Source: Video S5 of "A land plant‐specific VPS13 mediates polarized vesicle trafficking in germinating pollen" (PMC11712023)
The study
The authors screen for Arabidopsis mutants whose pollen is defective soon after pollination, and study one gene found this way, AtVPS13a, using mutants, electron microscopy and live imaging of pollen.

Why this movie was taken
To follow cytoplasmic calcium inside pollen after it is placed on a stigma. The pollen expresses the calcium sensor Yellow Cameleon 3.6 (YC3.6), driven by the ACT1 promoter; the pistil is an unpollinated wild-type one. Confocal images (20x lens) are shown as a false-colour YFP/CFP ratio, where a higher ratio means more calcium. There is no colour key; warmer colours probably mean a higher ratio. The methods give one image every 10 s for 30-50 min, but whether the movie keeps every image is not stated. The clock starts at 00:00 min. A red scale bar, printed upside down, appears to read 5 µm. Single panel. The caption does not give the genotype: the study imaged both wild-type and atvps13a mutant pollen, and this is probably wild type.

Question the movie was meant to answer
Does the calcium level in pollen change after pollination, and if so, when and where in the grain?

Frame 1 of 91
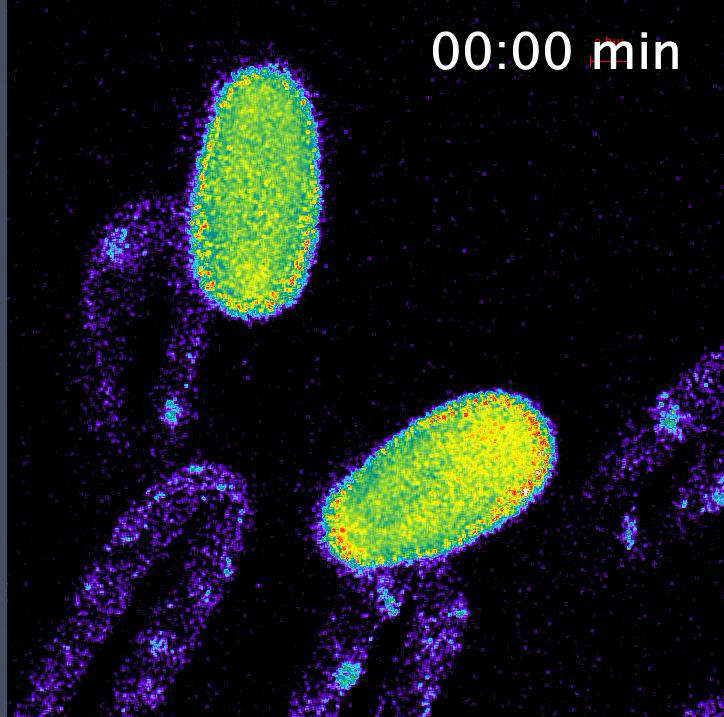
Two pollen grains sit on stigmatic papillae, the finger-like cells that must supply them with water. Arabidopsis has a dry stigma, so a desiccated grain depends on the papilla it touches to rehydrate; it then restarts its metabolism, polarises and pushes out a tube through the wall. In earlier work on Arabidopsis, calcium rose in the grain's cytoplasm after hydration, near the future germination site, where it is thought to help direct secretion. YC3.6 reports this because calcium binding brings its CFP and YFP closer together and raises the YFP/CFP ratio. Only the pollen carries the sensor, so the papillae's faint, patchy signal is probably autofluorescence and says nothing about their calcium.

Both grains are still narrow ellipsoids about twice as long as wide, which fits little hydration so far, and neither has a tube. The upper grain touches the flank of its papilla and has a fairly even, intermediate ratio, slightly higher at its lower end. The lower grain rests on a papilla tip and already looks uneven, with a higher ratio toward the end away from that contact. This could be an early calcium difference or uneven sensor signal; the speckled rim is probably wall autofluorescence or edge noise. A single frame gives no baseline, so the test is whether either pattern changes as water enters.

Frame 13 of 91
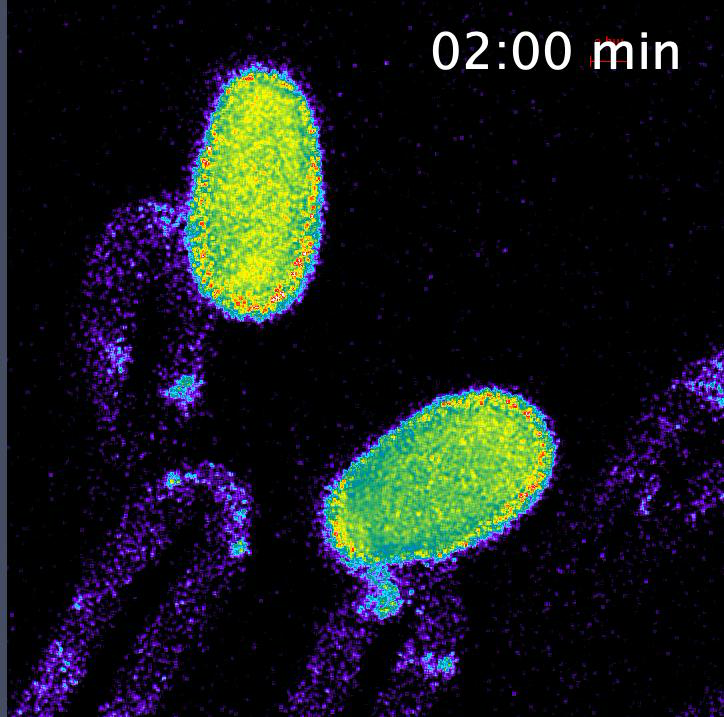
The two grains' calcium levels move in opposite directions, so each seems to regulate its cytoplasmic calcium on its own schedule. In the lower grain the YC3.6 ratio falls, most clearly around 00:40-01:00, then levels off by about 01:30. The high zone at the end away from the papilla fades, which favours a transient calcium rise over fixed uneven sensor signal; pumps probably return calcium to stores or export it. A narrow higher crescent persists at the pole nearer the papilla. The upper grain's ratio instead climbs gradually throughout its cytoplasm. Bleaching or detector drift shared by both grains would not easily produce opposite trends, though a focus shift in one grain could contribute.

The grains also hydrate at different speeds. The lower grain rounds clearly, its length:width ratio falling from about 1.9 to 1.7, while the upper only goes from 1.95 to 1.9; rounding tracks water uptake in Arabidopsis pollen (PMC7210763). Neither has germinated. Inside the papillae, bright bodies, probably plastids, shift along the cytoplasm around the dark vacuole, suggesting active streaming. By 02:00 one lies beneath the lower grain's contact; this may be chance passage rather than recruitment.

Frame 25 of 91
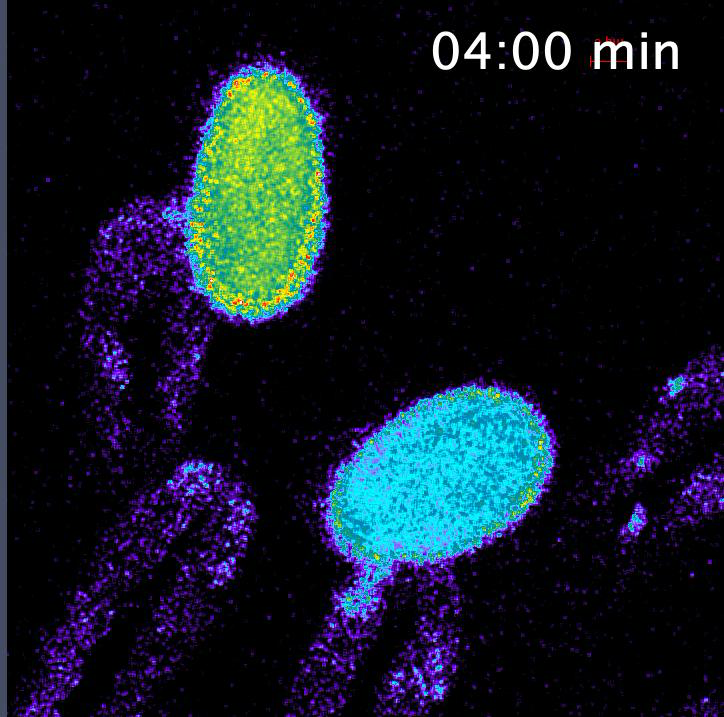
The lower grain is clearing calcium from its whole cytoplasm. Its YC3.6 ratio drops most steeply from about 02:20 to 03:20, then more slowly, to the lowest level so far. The crescent at the pole nearer the papilla outlasts the rest, shrinking to a trace by 04:00, so that end probably had a longer-lasting calcium source or slower removal. Pumps into stores or out of the cell are the likely route. The grain keeps rounding, its length:width ratio going from about 1.7 to 1.55, but the volume estimated from its outline grows only a few per cent, so dilution by incoming water is unlikely to explain the fall.

The upper grain stays high until about 03:00, then begins to decline, starting at its lower end while the opposite end remains higher. The opposite trends noted earlier now look more like one rise-and-fall programme running out of step. The upper grain is also the less hydrated of the two (length:width about 1.85), so hydration may set the timing. A pH effect on the sensor cannot be excluded.

The bright body beneath the lower grain moved off by 03:00 and another arrived by 04:00, favouring streaming over stable recruitment. Neither grain has a tube.

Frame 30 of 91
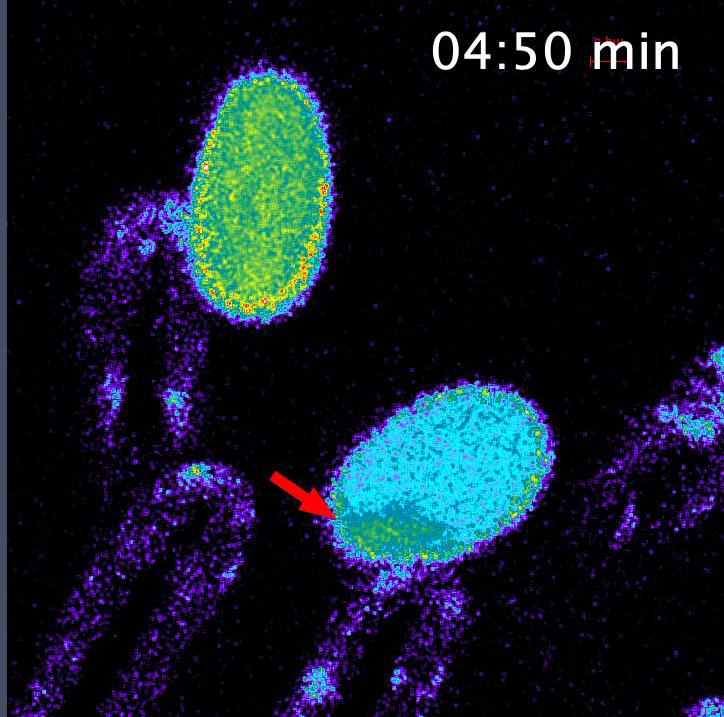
The lower grain starts a new, local calcium rise at the pole nearest its papilla, while the rest of its cytoplasm stays low. The crescent there remains only a trace until about 04:30, spreads along the papilla-facing flank at 04:40, then jumps within 10 s to a clearly higher YC3.6 ratio, highest near the pole. Calcium probably enters through plasma-membrane channels or leaves nearby stores faster than pumps can remove it; the ratio cannot separate these sources. No sudden swelling accompanies the jump, but the grain has rounded steadily up to this point (length:width now about 1.5), so membrane stretch or falling osmolarity could be what opens the channels. In vitro, the hypo-osmosensitive channels OSCA2.1 and OSCA2.2 drive calcium spiking in rehydrating Arabidopsis pollen (PMC11136663). The rise begins where the earlier crescent lingered, which suggests that this cortex was already specialised, perhaps as the future germination site. The authors' arrow marks it from 04:20, before the strong rise, and no tube has emerged.

The upper grain's ratio falls modestly, mostly in the end that had stayed higher, so its gradient flattens. It shows no comparable local rise, so the two grains remain out of step.

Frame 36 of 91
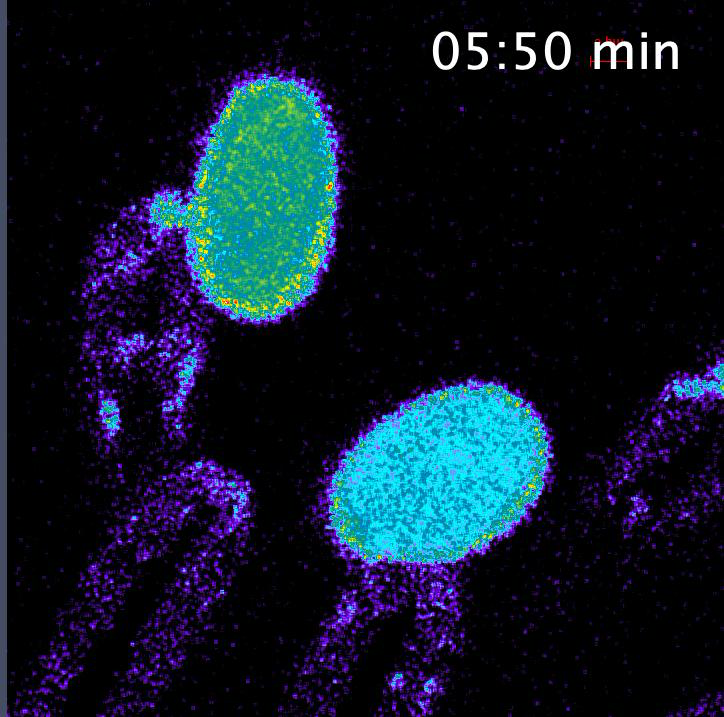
The lower grain ends its local calcium rise quickly and never lets it spread through the cytoplasm. The YC3.6 ratio near the papilla-facing pole starts falling by 05:00, fades through 05:20 and is almost back to the grain's low level by 05:30, leaving a small trace at the pole. A jump within 10 s followed by decay over about 40 s suggests a brief opening of calcium channels, then removal by pumps and binding by buffers, which would also keep the signal local. The trace again marks this cortex as distinct, but no tube has emerged, so its role as the germination site remains a guess.

The upper grain holds its ratio until about 05:20, then drops clearly. The fall leads in the lower half, while the far end stays slightly higher. This resembles the lower grain's earlier clearance, supporting a shared programme running later here. The upper grain is now rounding faster (length:width about 1.8 to 1.7), so its clearance coincides with quicker hydration. A bright body reaches its papilla contact at about 04:50-05:00 and is still there at 05:50. That is a longer stay than passing streaming would give, so organelles may be held at the contact, though chance lodging is possible.

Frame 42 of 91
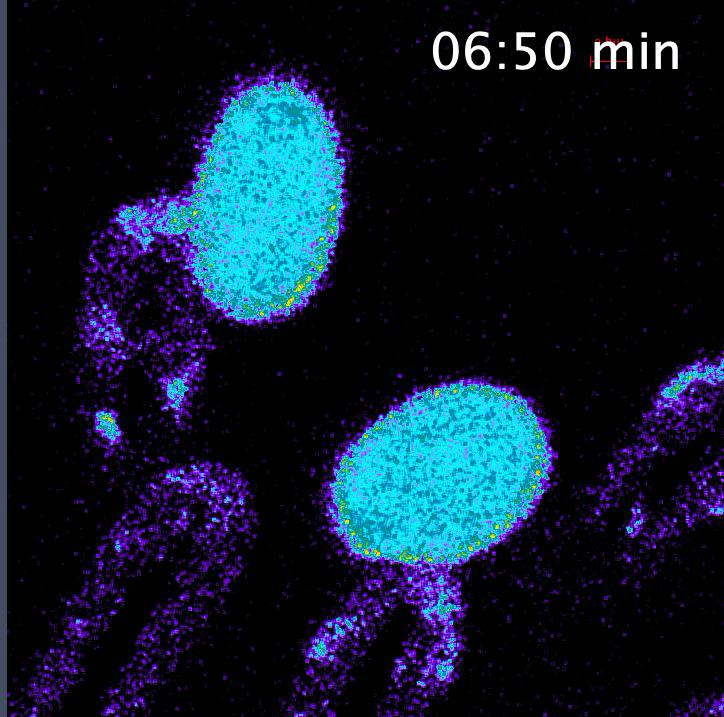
The upper grain finishes clearing its raised calcium and settles at about the level the lower grain already holds. Its YC3.6 ratio falls fastest from 05:40 to about 06:30, then nearly flattens out by 06:50. The lower grain barely changes meanwhile, so shared bleaching or detector drift cannot explain the drop. Two grains reaching a similar low level about three minutes apart supports a common programme: pumps probably restore a similar resting calcium level. Hydration is a good candidate for the timer, because the upper grain's rounding also trails the lower's by about three minutes and each grain made its steepest drop at a length:width ratio of about 1.7-1.6. The upper grain rounds during the fall, but the volume estimated from its outline hardly changes, so dilution is again an unlikely cause.

The upper grain clears last at the end away from its lower pole, where a small, slightly higher patch remains. This resembles the trace still visible at the lower grain's papilla-facing pole, but it lies away from the visible flank contact, so papilla contact alone may not position such zones. If the lower grain's sequence repeats, a local rise could follow there. The bright body stays at the upper grain's papilla contact throughout. Neither grain has a tube.

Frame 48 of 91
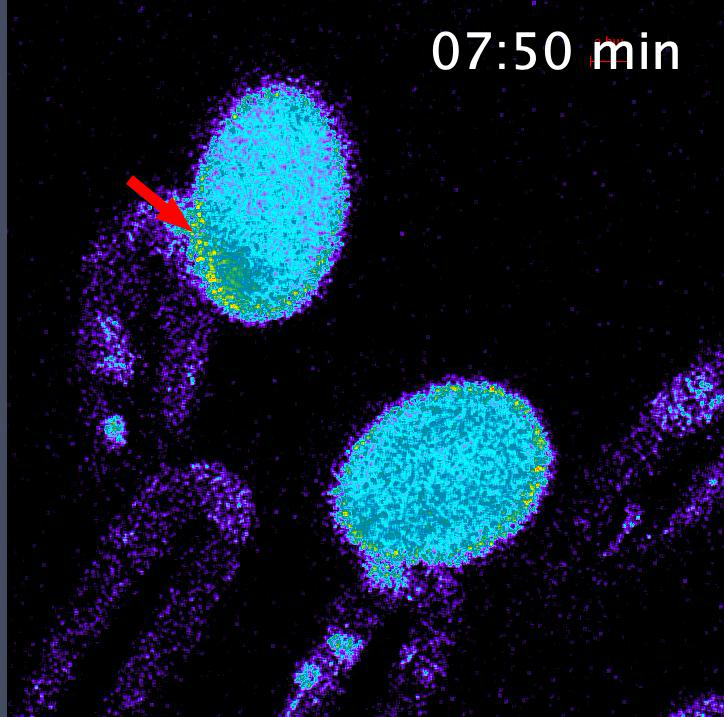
The upper grain now starts its own local calcium rise, on the side facing its papilla. The YC3.6 ratio there is still nearly flat at 07:40. By 07:50 it has jumped along the flank from just below the contact to the lower pole, strongest at the edge and fading inward, while the rest of the cytoplasm stays low. A jump within 10 s that is steepest at the cortex fits channels opening in the plasma membrane or nearby stores, with buffers and pumps confining the calcium.

Both grains thus clear their calcium, then fire locally about a minute later; the upper runs about three minutes behind. This strengthens the idea of a shared programme and suggests that the papilla orients the site. It corrects my suggestion that the last end to clear would fire: the upper grain's site lies in the half that cleared first. The lower grain shows no second local rise, and neither grain has a tube.

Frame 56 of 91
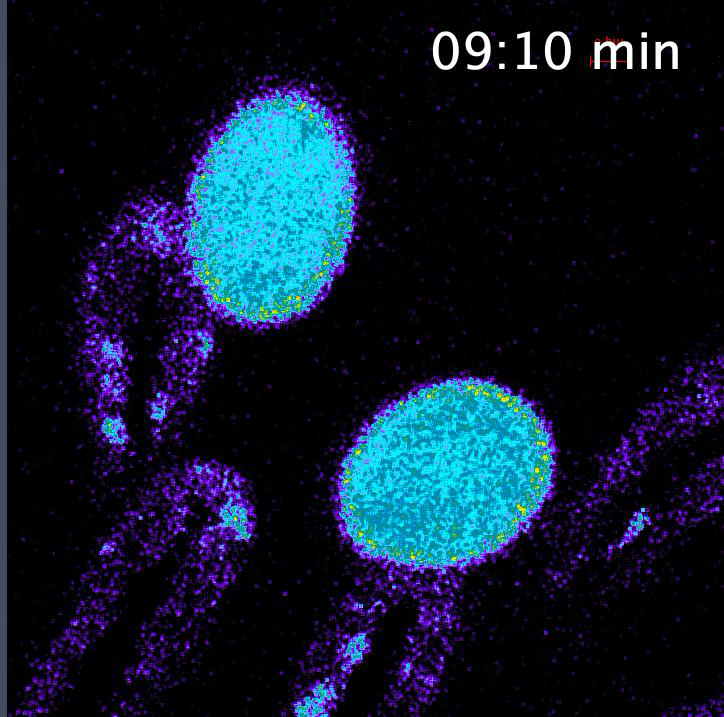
The upper grain's calcium rise proves almost as brief and local as the lower grain's. The YC3.6 ratio spreads further inward and across the lower pole by 08:00, filling roughly the lower third of the grain, but most of it is gone by 08:20. The papilla-facing lower third does not quite return to its earlier level: it stays slightly above the far end through 09:10, so a small leak of calcium may continue there. A rise over 10-20 s and a fall within about 20 s suggest that most channels close quickly while pumps and buffers remove the calcium before it can cross the grain. This strengthens the case for one shared programme: a short, papilla-side pulse in each grain.

The upper grain becomes wider and shorter (length:width about 1.5 to 1.4), probably through continued water uptake. The lower grain has no second pulse, although the ratio throughout its cytoplasm has crept up a little since about 07:20. Neither has a tube, so a pulse does not lead to visible germination within minutes.

By 09:00 a bright body reaches the tip of a papilla with no visible grain, so streaming alone can bring such bodies there.

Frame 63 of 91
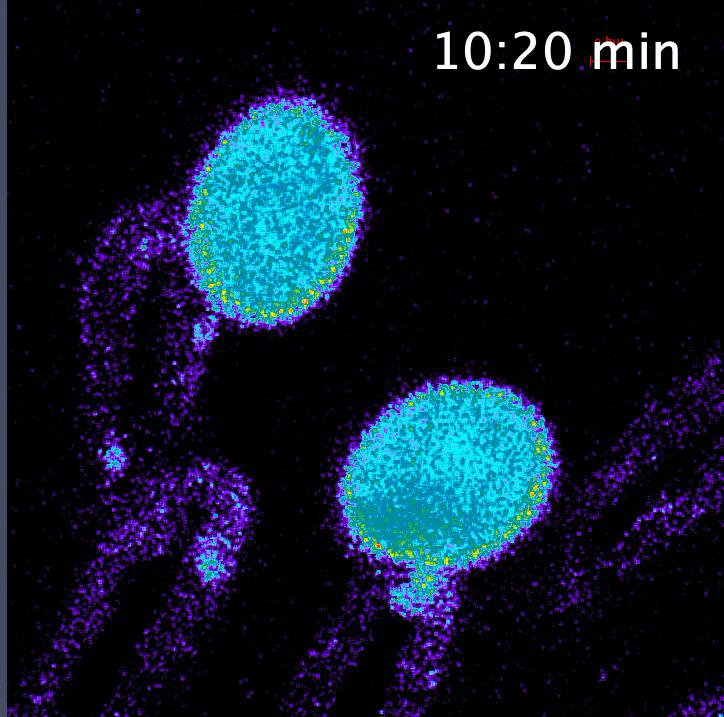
The lower grain begins a second, weaker calcium rise in the cytoplasm at the papilla-facing pole that fired earlier. The YC3.6 ratio there is slightly raised by about 09:20 and builds unevenly until a broad zone stands out at 10:10-10:20, while the far half stays low. The first pulse jumped within 10 s, but this rise takes about a minute and has not yet collapsed, so probably a modest, persistent leak or influx slightly outpaces pumping. Its return to the same pole strengthens the idea that this pole is specialised for germination, and shows that one brief pulse is not the whole programme. By now the lower grain has stopped rounding (length:width about 1.25), so its main water uptake is probably over.

The upper grain is still rounding (length:width about 1.4 to 1.3). Its ratio creeps up through the whole cytoplasm, far end included, and forms no local zone that stands out. The lower grain does not share this rise in its far half, so detector drift is unlikely; resting calcium may be resetting upward, although a slow focus change could contribute.

Bright bodies in the lower grain's papilla reach the contact by 10:10-10:20. Because they approach through the papilla, their signal there is not an emerging tube; streaming remains sufficient to explain them.

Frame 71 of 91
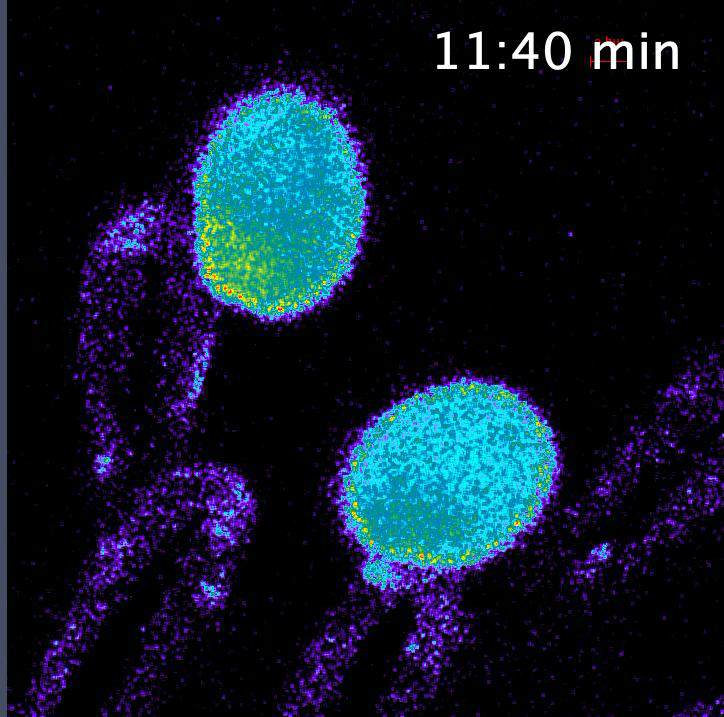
The upper grain fires a second local calcium pulse at the site of its first, on the papilla-facing flank and lower pole. That flank is only faintly raised at 11:30; by 11:40 the YC3.6 ratio has jumped through the lower third, strongest at the cortex, while the opposite end rises only slightly. As before, channels probably open at or near the plasma membrane, and buffers and pumps confine most of the calcium. Firing again at the same place after nearly four minutes suggests a lasting, specialised cortex, and corrects my idea of a single pulse per grain. In the same 10 s the grain tilts, shifts by about 1 µm along its papilla, and begins to square off at the papilla-facing lower corner, where the calcium is highest. This could be local yielding of the wall or the grain pressing differently on its papilla. A changed optical plane could contribute, but would not readily recreate the first pulse's pattern. Whether calcium causes the movement or the reverse is unclear.

The lower grain holds its weak, broad rise at the papilla-facing pole, consistent with sustained influx roughly balanced by removal. Neither grain has a tube; the bright signal beneath the lower grain still belongs to its papilla.

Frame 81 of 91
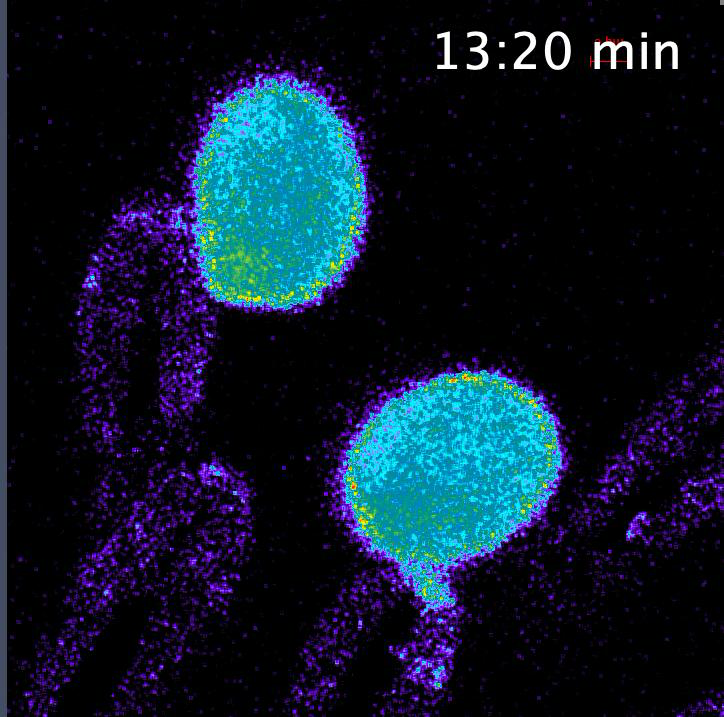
The lower grain fires again at its established papilla-facing site, so its local calcium rises seem to be a repeating series. The weak broad rise strengthens into a clear pulse by 12:10, peaks around 12:10-12:30 and falls back to a faint zone by 13:00, so my balance of steady influx and removal was too simple. Probably a persistent leak supports bursts of channel opening. This time the YC3.6 ratio also rises slightly in the far half, latest at about 12:40-13:00, so a little calcium may cross the grain, though its slow movement away from the papilla, about 1 µm by 13:20, could alter the plane.

The upper grain loses most of its second pulse by 12:00, within about 20 s, but its whole cytoplasm stays higher than before. A modest patch is back at the papilla-facing lower flank by 12:10-12:20 and persists to 13:20, so calcium entry there has probably shifted from brief to sustained. The squared corner at the same site grows to about 2 µm beyond the rest of the outline by 12:20, then holds. It may be a first bulge of the wall, or shape imposed by the papilla after the grain tilted.

The tube-like projection beneath the lower grain at 13:20 is probably not a tube: a bright body was separate from the grain in that side of the papilla at 13:00, consistent with streaming up to the contact.

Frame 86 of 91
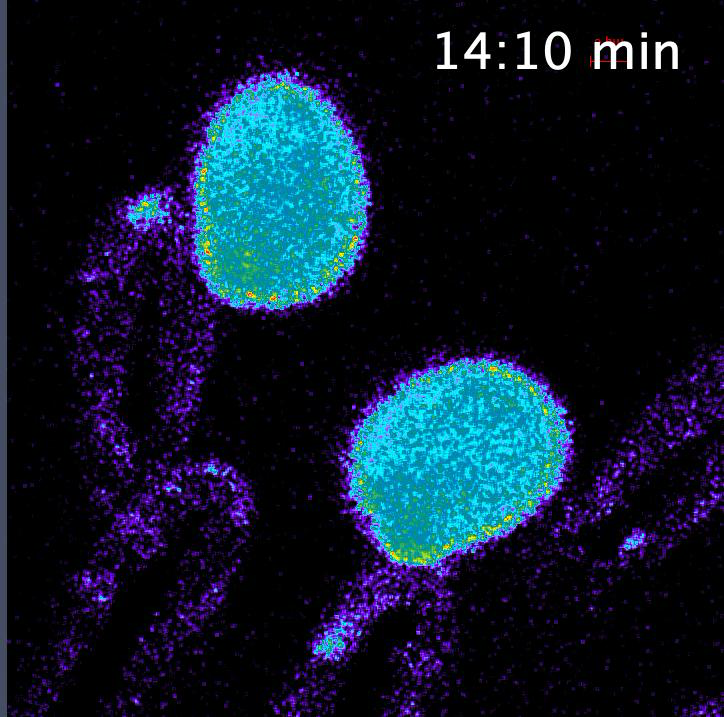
The lower grain appears to be starting to germinate, pushing a blunt bulge toward its papilla with calcium concentrated at the tip. A last broad, weak rise on its papilla-facing side peaks around 13:30 and is nearly gone by 13:50. Meanwhile that end changes from rounded to tapered, and at 14:00 a small cap of high YC3.6 ratio appears there and is still present at 14:10. Calcium is probably now entering through a smaller patch of membrane, where it could direct vesicle fusion and wall loosening while turgor pushes the weakened site outward. Tip-focused calcium is well known in growing pollen tubes, but slight rotation or a focus change could exaggerate the bulge, and no tube is yet clear. The grain body moves a further 1 µm or so from the papilla as the taper forms, as if the bulge were pushing against it.

The bright body beneath it rounds the papilla tip and travels down the opposite side, confirming that the earlier projection was streaming papilla content. The upper grain keeps a weak, fluctuating patch at its established site. Its squared corner there stays but does not lengthen, so it has deformed at the site without clearly germinating.

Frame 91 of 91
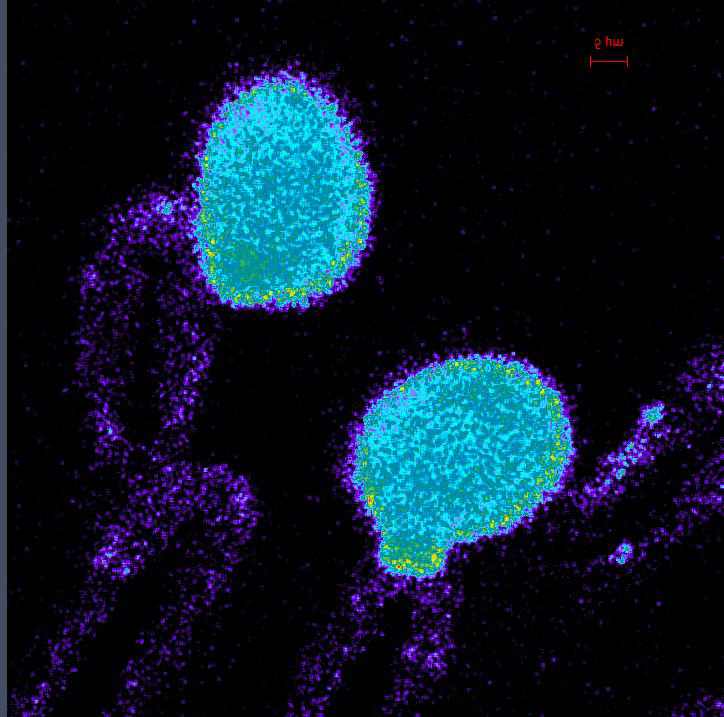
The lower grain has germinated, and its young tube emerges within the zone where the calcium pulses fired. From 14:10 the taper sharpens into a short, blunt cylinder about 7 µm wide with a distinct neck, persisting through every frame, so rotation or defocus no longer explains it. Its tip advances by only about 1.5 µm toward the papilla while the body moves about 1 µm the other way. A high YC3.6 ratio stays within the protrusion, strongest near the tip, while the grain body stays low. Calcium probably keeps entering at the apex, where it could guide secretion of membrane and wall material as turgor pushes the weakened site outward.

The first pulse came about nine minutes before emergence, so this cortex was marked well in advance. That supports a role in choosing or preparing the site, although correlation cannot show that calcium causes germination. Whether the tube has entered the papilla wall cannot be resolved.

The upper grain keeps its weak, fluctuating papilla-side patch and the squared corner beside it, but the corner has not grown into a tube, so this grain has not yet confirmed the same outcome.

